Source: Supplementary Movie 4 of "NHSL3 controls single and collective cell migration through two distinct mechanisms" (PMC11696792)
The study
The authors study NHSL3, a member of the Nance-Horan Syndrome protein family, in human breast epithelial cell lines. They remove or deplete it and test what it does in the migration of single cells and of cell sheets.

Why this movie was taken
It is the wound healing assay comparing unmodified MCF10A cells with cells lacking NHSL3. Cells were grown as monolayers on fibronectin in an insert; lifting the insert leaves a cell-free gap between two monolayers. Three panels, left to right: parental cells (Par) and two independent CRISPR/Cas9 knock-out clones (NHSL3 KO1, NHSL3 KO2). Phase contrast with a 10x objective; no fluorescent marker, so grey levels do not report any protein. Overall brightness and contrast differ between panels. One image every 10 min; the clock at lower right gives hours and minutes after lifting the insert, from 00:00 to 17:10. Scale bar 100 µm.

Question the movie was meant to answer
How do monolayers with and without NHSL3 behave after the insert is lifted, and do the three lines differ?

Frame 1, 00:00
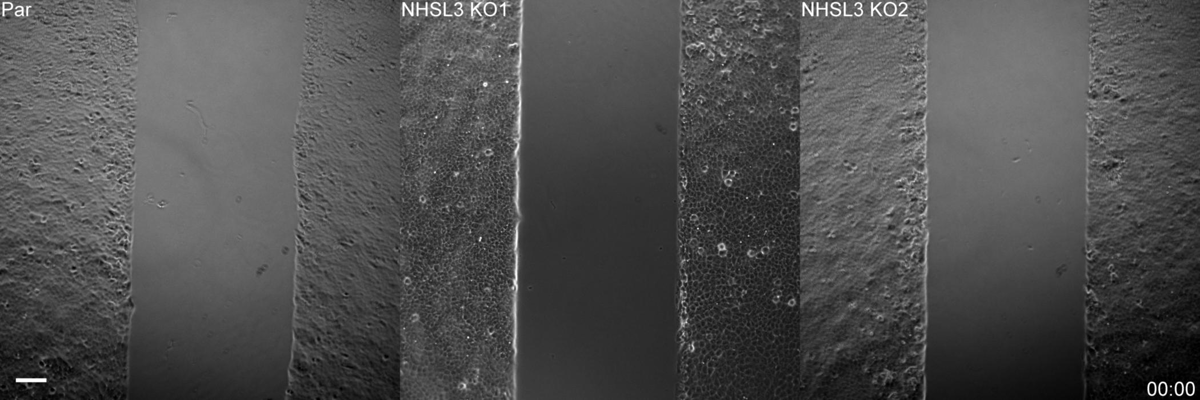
Each panel holds two sheets of MCF10A breast epithelial cells facing each other across bare substrate. Within a sheet, cadherin junctions couple neighbouring cells mechanically, and integrins grip the fibronectin. In such epithelia, a free edge normally prompts border cells to extend lamellipodia: Rac activates the WAVE complex, which turns on Arp2/3 to build branched actin. Border cells pull on followers through their junctions, followers also crawl, and the sheet advances until the opposing fronts meet and contact stops them. Other work links Nance-Horan family proteins to the WAVE machinery: NHSL1 binds the WAVE complex and restrains lamellipodia and migration in melanoma cells (PMC8478917), and it controls migration persistence in MCF10A cells (PMC10272187). Losing NHSL3 could therefore change front speed, cell coordination or both, in either direction.

At this moment the sheets are confluent and have not begun to migrate. The fronts still keep the straight outline moulded by the insert, with no leader cells or broad lamellipodia resolved, even in the close-up of KO1. The three gaps are similar, about 520–545 µm, with the parental one slightly the widest and broader at its upper end, so small later differences in gap width should be read with that head start in mind. KO1 cells form a tightly packed cobblestone, showing that an epithelial sheet can form without NHSL3. The scattered round, refractile cells are probably dividing or poorly attached. The panels' different texture and KO1's bright rim may be largely optical, so I would not read them as phenotypes.

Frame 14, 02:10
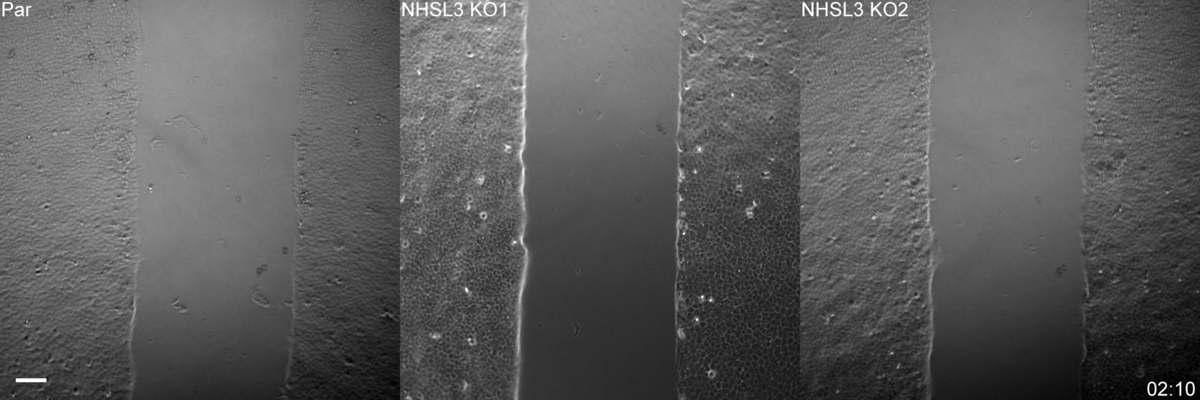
The sheets are in the slow opening phase of migration: border cells have begun to push onto the fibronectin, but the tissue behind has barely moved. In KO1 the moulded edge became scalloped within the first hour, with shallow bulges beside lagging notches that persist. Border cells are therefore advancing unevenly, probably through local Rac- and Arp2/3-driven protrusion, although individual lamellipodia are not resolved. Each front has gained at most about 20 µm, roughly one cell width. The knock-out gaps may have narrowed slightly more than the parental one, but the difference is too small to trust, so NHSL3 is not needed to start advancing.

Many rough, raised cells near the parental and KO2 borders had smoothed out within 20–40 minutes, probably as cells disturbed by insert removal respread or loose ones left. In KO1, most early round cells disappeared within an hour and others appeared elsewhere, which favours mitotic rounding for some, though loose cells drifting remain possible.

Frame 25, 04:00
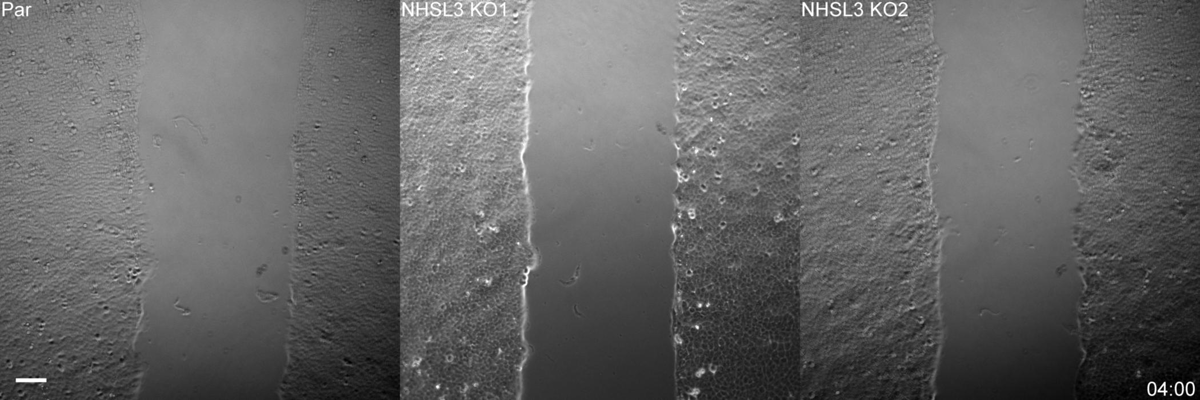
The sheets are beginning to leave the slow start-up phase, and KO2 does so first. From about 03:00 its fronts speed up to roughly 16–20 µm/h each and gain about 25 µm over the interval, against about 16 µm per parental front and 12 µm per KO1 front. KO2 is therefore pulling ahead, while KO1, also lacking NHSL3, starts no earlier than the parental cells, so an early start is not yet a shared knock-out trait. Parental fronts are now wavy as well, so uneven advance does not depend on losing NHSL3 either.

In KO1, one notch has barely moved while its shoulders crept forward, deepening the scallop. Patches of the bright rim have faded where the edge bulges. Because that halo marks a thick edge, the border cells there are probably flattening and spreading thin lamellae onto the fibronectin. Junctions and perhaps an actin cable could hold the notch back, but neither is visible.

Many round cells in KO1 are dividing within the sheet. Several swell into a single bright ring, become a close pair in the same spot one frame later, and sink back into the cobblestone within about 20–40 minutes, as expected for mitotic rounding followed by cytokinesis. They become more numerous from about 02:50; a few bright bodies that stay put unchanged are probably dead cells or debris.

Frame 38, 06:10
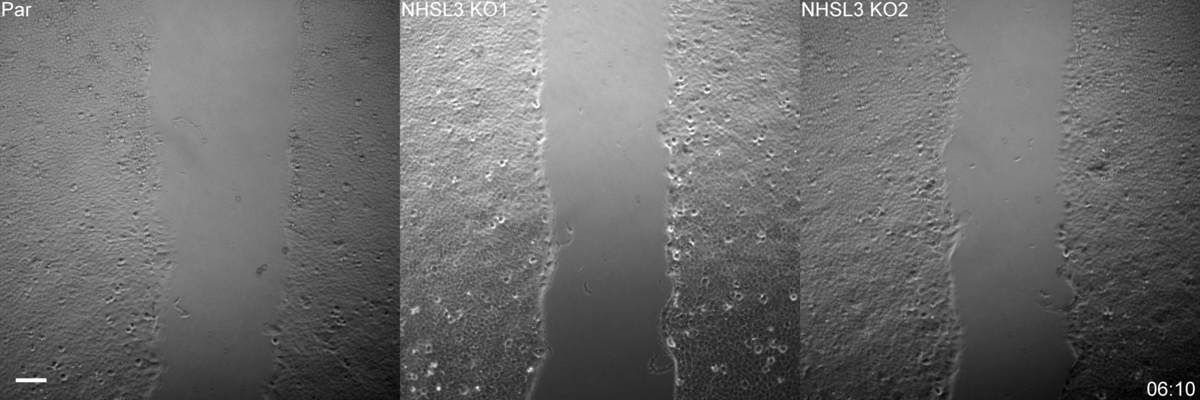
All three lines are now in sustained sheet migration. Each front gained roughly 37–50 µm on average in about two hours, at least double its earlier pace, though the left parental and KO1 fronts gained more than twice as much as the right ones. Both knock-out gaps are now narrower than the parental one (KO2 about 360–370 µm, KO1 about 400 µm, parental about 415 µm). KO2's lead is becoming credible, but KO1 is still too close to parental to call. NHSL3 is therefore not needed for the sheets to speed up.

In KO1, the bright rim of the left front faded progressively, so most border cells there have probably flattened into thin, gripping lamellae, giving the sheet more traction. On the right front, cells beside a bright concave notch pushed ahead until the sheet reached a dark body lying on the substrate; the notch softened only late. A broad bulge leads the upper left KO2 front, while part of the upper right parental front has advanced little.

The layer stays continuous behind the borders, but followers are mobilised from the edge backward: cells within 100 µm of the fronts move at about 8–22 µm/h, those 200–250 µm back at only about 2–7 µm/h. Such backward recruitment is known from other wounded sheets (PMC4109844), where border cells stretch and then entrain the rows behind. Movement fades most steeply in KO2, whose cells beyond about 250 µm hardly move, although its borders are the fastest.

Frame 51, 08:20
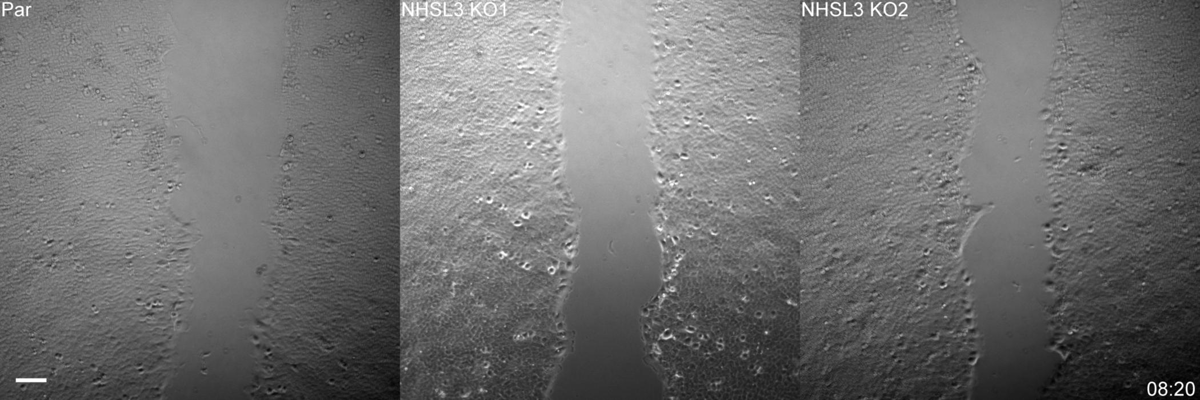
All three lines keep up steady sheet migration, with each front gaining roughly 50 µm, or about 25 µm/h, slightly faster than before. The gaps now average about 250–260 µm in KO2, 290 µm in KO1 and 305 µm in parental cells. KO2 keeps its lead, but the parental sheets closed by a similar amount, so the lead was mostly built earlier. KO1 remains too close to parental to rank.

Advance is increasingly uneven along each border. In KO2's left sheet, a tongue of cells pushed ahead while its neighbours lagged, sharpening the border into a smooth, bright arc. In KO1's right sheet, two bulges gained about 50–60 µm while the concave stretch between them gained only about 20 µm. Such smooth arcs probably mean that cells under tension are being towed by protruding neighbours, perhaps through a contractile actin cable, though weak local protrusion could look the same. Parental fronts also advanced more in their lower halves, so the unevenness does not depend on losing NHSL3.

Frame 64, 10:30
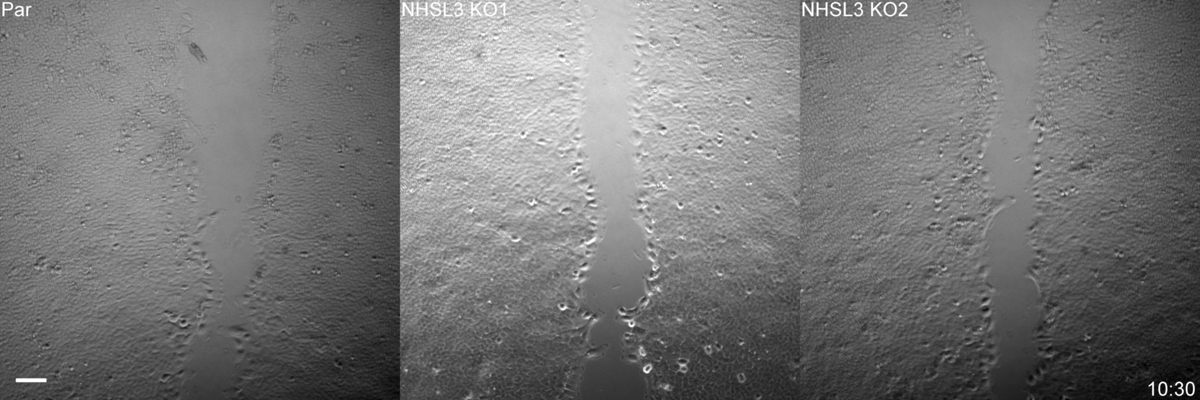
The parental and KO1 sheets are still accelerating, while KO2 holds its pace. Each parental front gained about 65 µm (about 30 µm/h) and each KO1 front about 70 µm (about 32 µm/h), against about 55 µm (25 µm/h) in KO2. KO1 has therefore caught up: both knock-out gaps now average about 130 µm and the parental one about 175 µm. The two clones reach the same point by different routes, KO2 by starting earlier and KO1 by moving faster later, so their shared lead need not reflect one change in speed.

Opposing tongues of cells are now approaching each other. Low in KO1, both fronts bulge to within about 50 µm, and elongated cells fan out behind the left bulge, probably leader-like cells pulling followers through their junctions. The parental sheets nearly meet low down, though contact is not resolved, while their upper gap is still about 250 µm.

The mobile zone has spread deep into the tissue: cells 200–250 µm behind the borders now move at about 9–18 µm/h in all lines, several times faster than at 06:10. It remains shallowest in KO2. Followers thus join progressively, probably through junctional pulling and freed space, and losing NHSL3 has not broken the sheets apart.

In KO2, the smooth left arc advanced about as far as the neighbouring tongue, and another arc formed opposite. Keeping pace favours towing or active contraction over a pinned edge. In other epithelia, concave edges tend to close by contractile actin cables and convex edges by lamellipodial crawling (PMC12527913), but no cable can be seen here.

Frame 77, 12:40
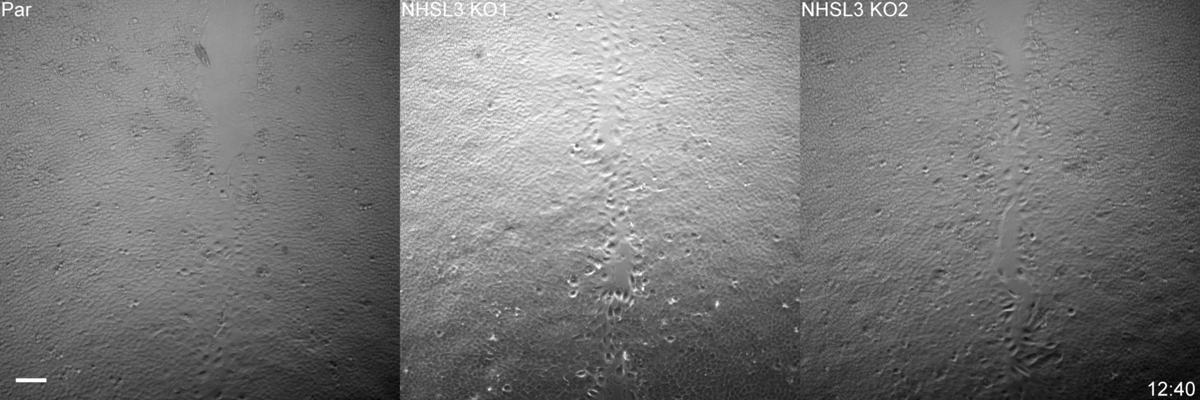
The sheets have passed from open migration to fusion: opposing fronts meet at their leading tongues, and closure then spreads along the border. Thin lamellae bridge the lower parental gap from about 10:50, KO1's lower bulges meet at about 11:00–11:10, and the tip of KO2's left tongue touches the opposite sheet at about 11:20. Where fronts meet, their edges give way to continuous cell cover without obvious overlap, probably through contact inhibition and new cadherin junctions, neither shown directly.

Still-open fronts gained roughly 45–60 µm each, close to their earlier pace. KO1 is now almost sealed, with only slits and one pocket about 60 µm wide. KO2 has closed along most of its border but keeps a narrow pocket beside its smooth arc and a wedge up to about 160 µm wide at the upper end of the field. The parental upper gap is just as wide, up to about 180 µm, but extends much further, tapering to a closed lower half, so parental cells have the most open area although they were among the first to touch. The clones therefore differ: the line that led until 10:30, KO2, is now behind KO1.

KO1 border cells extend thin, rounded lobes into their shrinking pocket, suggesting that lamella-like protrusion persists without NHSL3. KO2's arc advanced too, and the pocket it bounds is closing mainly sideways into a slit.

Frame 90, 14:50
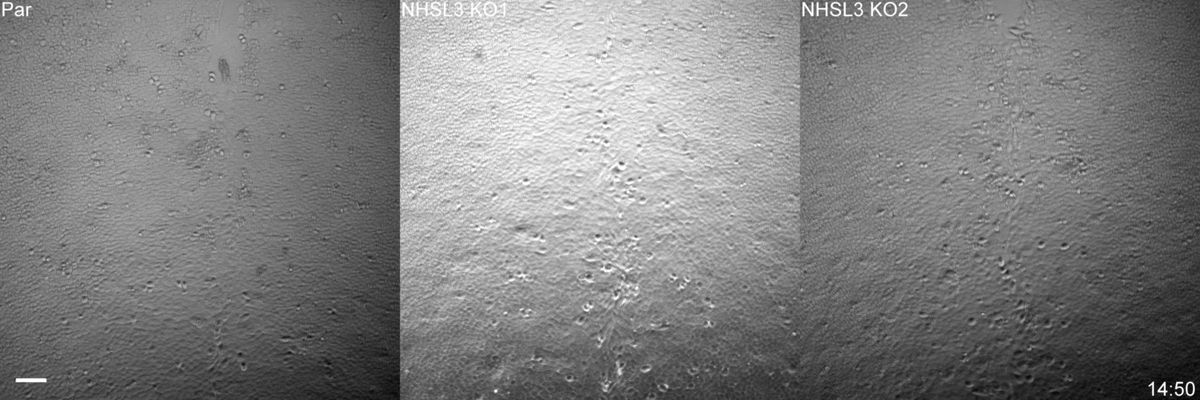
The sheets are completing fusion, but the two knock-out clones do not finish together. KO1 has no resolvable opening from about 13:10. In KO2 the arc-sided pocket sealed by about 14:10, yet the wedge at the upper end of the field is still a bare-looking patch about 80 µm wide, down from about 160 µm. The last upper parental gap shrank similarly, from about 180 µm to a smooth strip about 90 µm wide but longer, either still open or covered in part by very thin cells. KO1 thus finishes first here, while KO2 and parental cells both keep a remnant, so early final closure is not a trait shared by the knock-outs.

KO1's roughly 60 µm pocket was mostly covered within 20 minutes, faster than cell bodies had been advancing. Its border cells pointed inward like spokes, so thin lamellae probably spread ahead of them, suggesting crawling rather than an actin purse string. KO2's smooth-sided pocket narrowed more slowly to a slit before sealing, so its arc may have lacked such protrusions.

Fusion does not stop the tissue. In all three lines both sheets keep flowing toward the seam, by about 35–40 µm near it in parental and KO1 cells and 25–30 µm in KO2. Cells meeting head-on while those behind keep arriving can explain the elongated, crowded and raised cells along the seams, especially in KO1. Many round cells now appear as close pairs within the sheets, so some are probably dividing.

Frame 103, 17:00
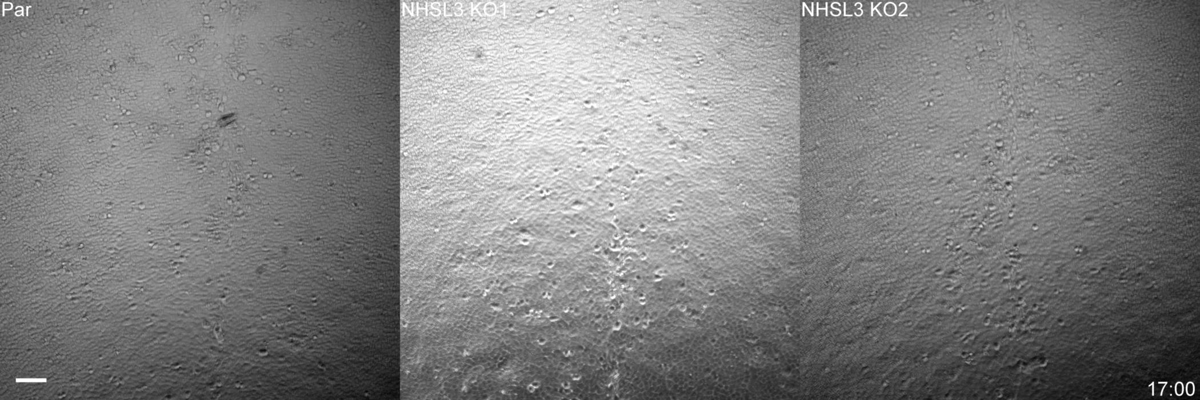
The sheets have changed from closing the gap to settling the seam. KO2's last upper wedge disappeared at about 15:50–16:00 and the upper parental strip at about 16:10–16:20, so all three lines end fully or almost fully covered, KO1 long first and the other two within about half an hour of each other.

The tissue is still converging in every line. Cells within about 100 µm of the seam moved another 25–30 µm toward it in parental and KO1 sheets and about 20 µm in KO2, from both sides, with the movement fading with distance and most steeply in KO2. Followers therefore keep flowing in after contact and are only gradually braked, which compresses the seam. In KO1, the elongated cells low on the seam gave way to compact cells, and the crowded, raised cluster narrowed into a thinner line. This slow packing likely reflects contact inhibition and maturing junctions, though raised cells could also be extruding.

Round cells, many paired, came and went within 20–30 minutes across the sheets of all three lines, which favours division for many; loose or dying cells remain possible.

Overall, MCF10A cells lacking NHSL3 still migrate, fuse and repack. KO1 sealed clearly sooner than parental cells; KO2 led early but finished only slightly sooner. One field per line supports at most a modest difference and cannot identify its mechanism.

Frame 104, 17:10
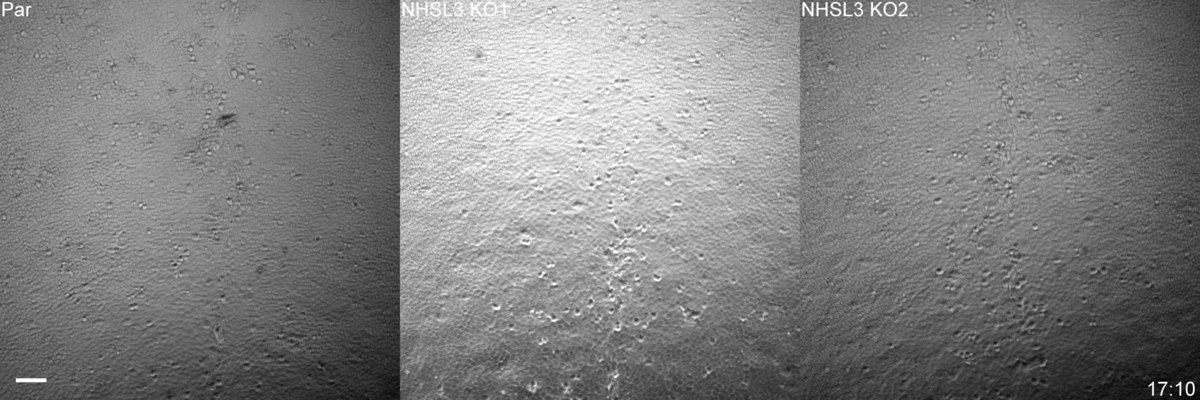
The fused sheets barely move in these last 10 minutes, and no gap reopens in any line. KO1's raised seam cells hold nearly the same positions, so packing remains slow beside the cell behaviour around them.

The clearest activity is cell division. In KO1, at least five single round cells, beside the seam and within the sheet, each became a close pair in the same place, as expected when a rounded mitotic cell completes anaphase and cytokinesis. Several pairs seen at 17:00 are no longer raised, probably because daughters flattened back into the monolayer, while other cells newly rounded up.

KO1 cells can thus divide within a coherent sheet without NHSL3. Division may help fill the healed area, but closure came mainly from advancing fronts, and these frames cannot compare division rates between lines. Nothing here changes the comparison: KO1 closed first, and KO2 and parental cells finished close together.

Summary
MCF10A sheets closed the gap by collective migration. Border cells advanced over fibronectin while the layer behind stayed continuous, probably through cadherin junctions and the followers' own crawling. At 00:00 all three lines faced gaps of about 520–545 µm with straight, moulded borders. The fronts gained little for about three hours and became scalloped, then accelerated gradually: about 20 µm/h per front by 05:00–06:00, 25 by 08:00, and 30 or more around 09:00–11:00 in parental and KO1 cells, while KO2 started earlier and levelled off at about 25. Movement spread backward into the sheets, so that by 10:30 cells 200–250 µm behind the borders moved at about 9–18 µm/h. Advance was uneven: tongues of cells led, while smooth arcs between them lagged or were probably towed. Opposing tongues first touched at about 10:50 in parental cells, 11:00–11:10 in KO1 and 11:20 in KO2. Fusion then spread along the borders. KO1 sealed by about 13:10; a last opening at the upper end of the field persisted until about 15:50–16:00 in KO2 and 16:10–16:20 in parental cells. The sheets merged without obvious overlap, probably through contact inhibition and new junctions. In all lines they kept flowing toward the seam for hours after contact, while seam cells slowly repacked and round cells divided.

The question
The movie answers partly. It clearly shows that all three lines migrate as coherent sheets and fuse, so NHSL3 is not required for wound closure. Differences are modest. Average gaps fell to about 130 µm in both clones and 175 µm in parental cells by 10:30, a lead of under an hour, and part of it reflects the slightly wider parental gap at the start: from 04:00 to 10:30 all three lines closed by nearly the same amount (about 315–330 µm). The clones also differ from each other. KO2 led early but kept an opening almost as long as the parental cells; KO1 started no earlier but sealed first. With one field per line and uneven fronts, the movie cannot establish the size of the effect or its mechanism; replicate wounds and NHSL3 re-expression are needed.

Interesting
First, follower movement may be more telling than front speed. In KO2, motion fades more steeply behind the border than in parental cells although its fronts were the fastest until about 06:00; KO1 does not clearly differ. A companion velocity-map movie of this study shows the same tendency, with parental motion reaching deeper than in one knock-out. NHSL3 might help border cells entrain the rows behind. Confidence is low to moderate; velocity profiles from many wounds, with rescue and junction-tension measurements, would test it.

Second, KO2 sped up about an hour before the other lines, but KO1 did not. An earlier start could be clonal variation or local cell density rather than loss of NHSL3. Density-matched wounds in several clones would separate these.

Third, smooth concave arcs formed in KO1 and KO2 and advanced beside protruding tongues. They could mark contractile actin cables, which in other epithelia favour concave edges (PMC12527913), or weakly protrusive cells under tow. I am confident of the shape, not the mechanism. Live actin and myosin imaging, laser cuts and myosin inhibition would test this, and quantifying arcs would show whether they differ from parental fronts.

Fourth, crowded, raised cells persisted along KO1's seam for hours after contact. Continued inflow from both sides probably compresses them, but parental sheets flowed in as much, so why KO1 looks most crowded is open; division, extrusion or contrast could contribute. Nuclear, E-cadherin and caspase reporters, with and without division blocked, would distinguish these.

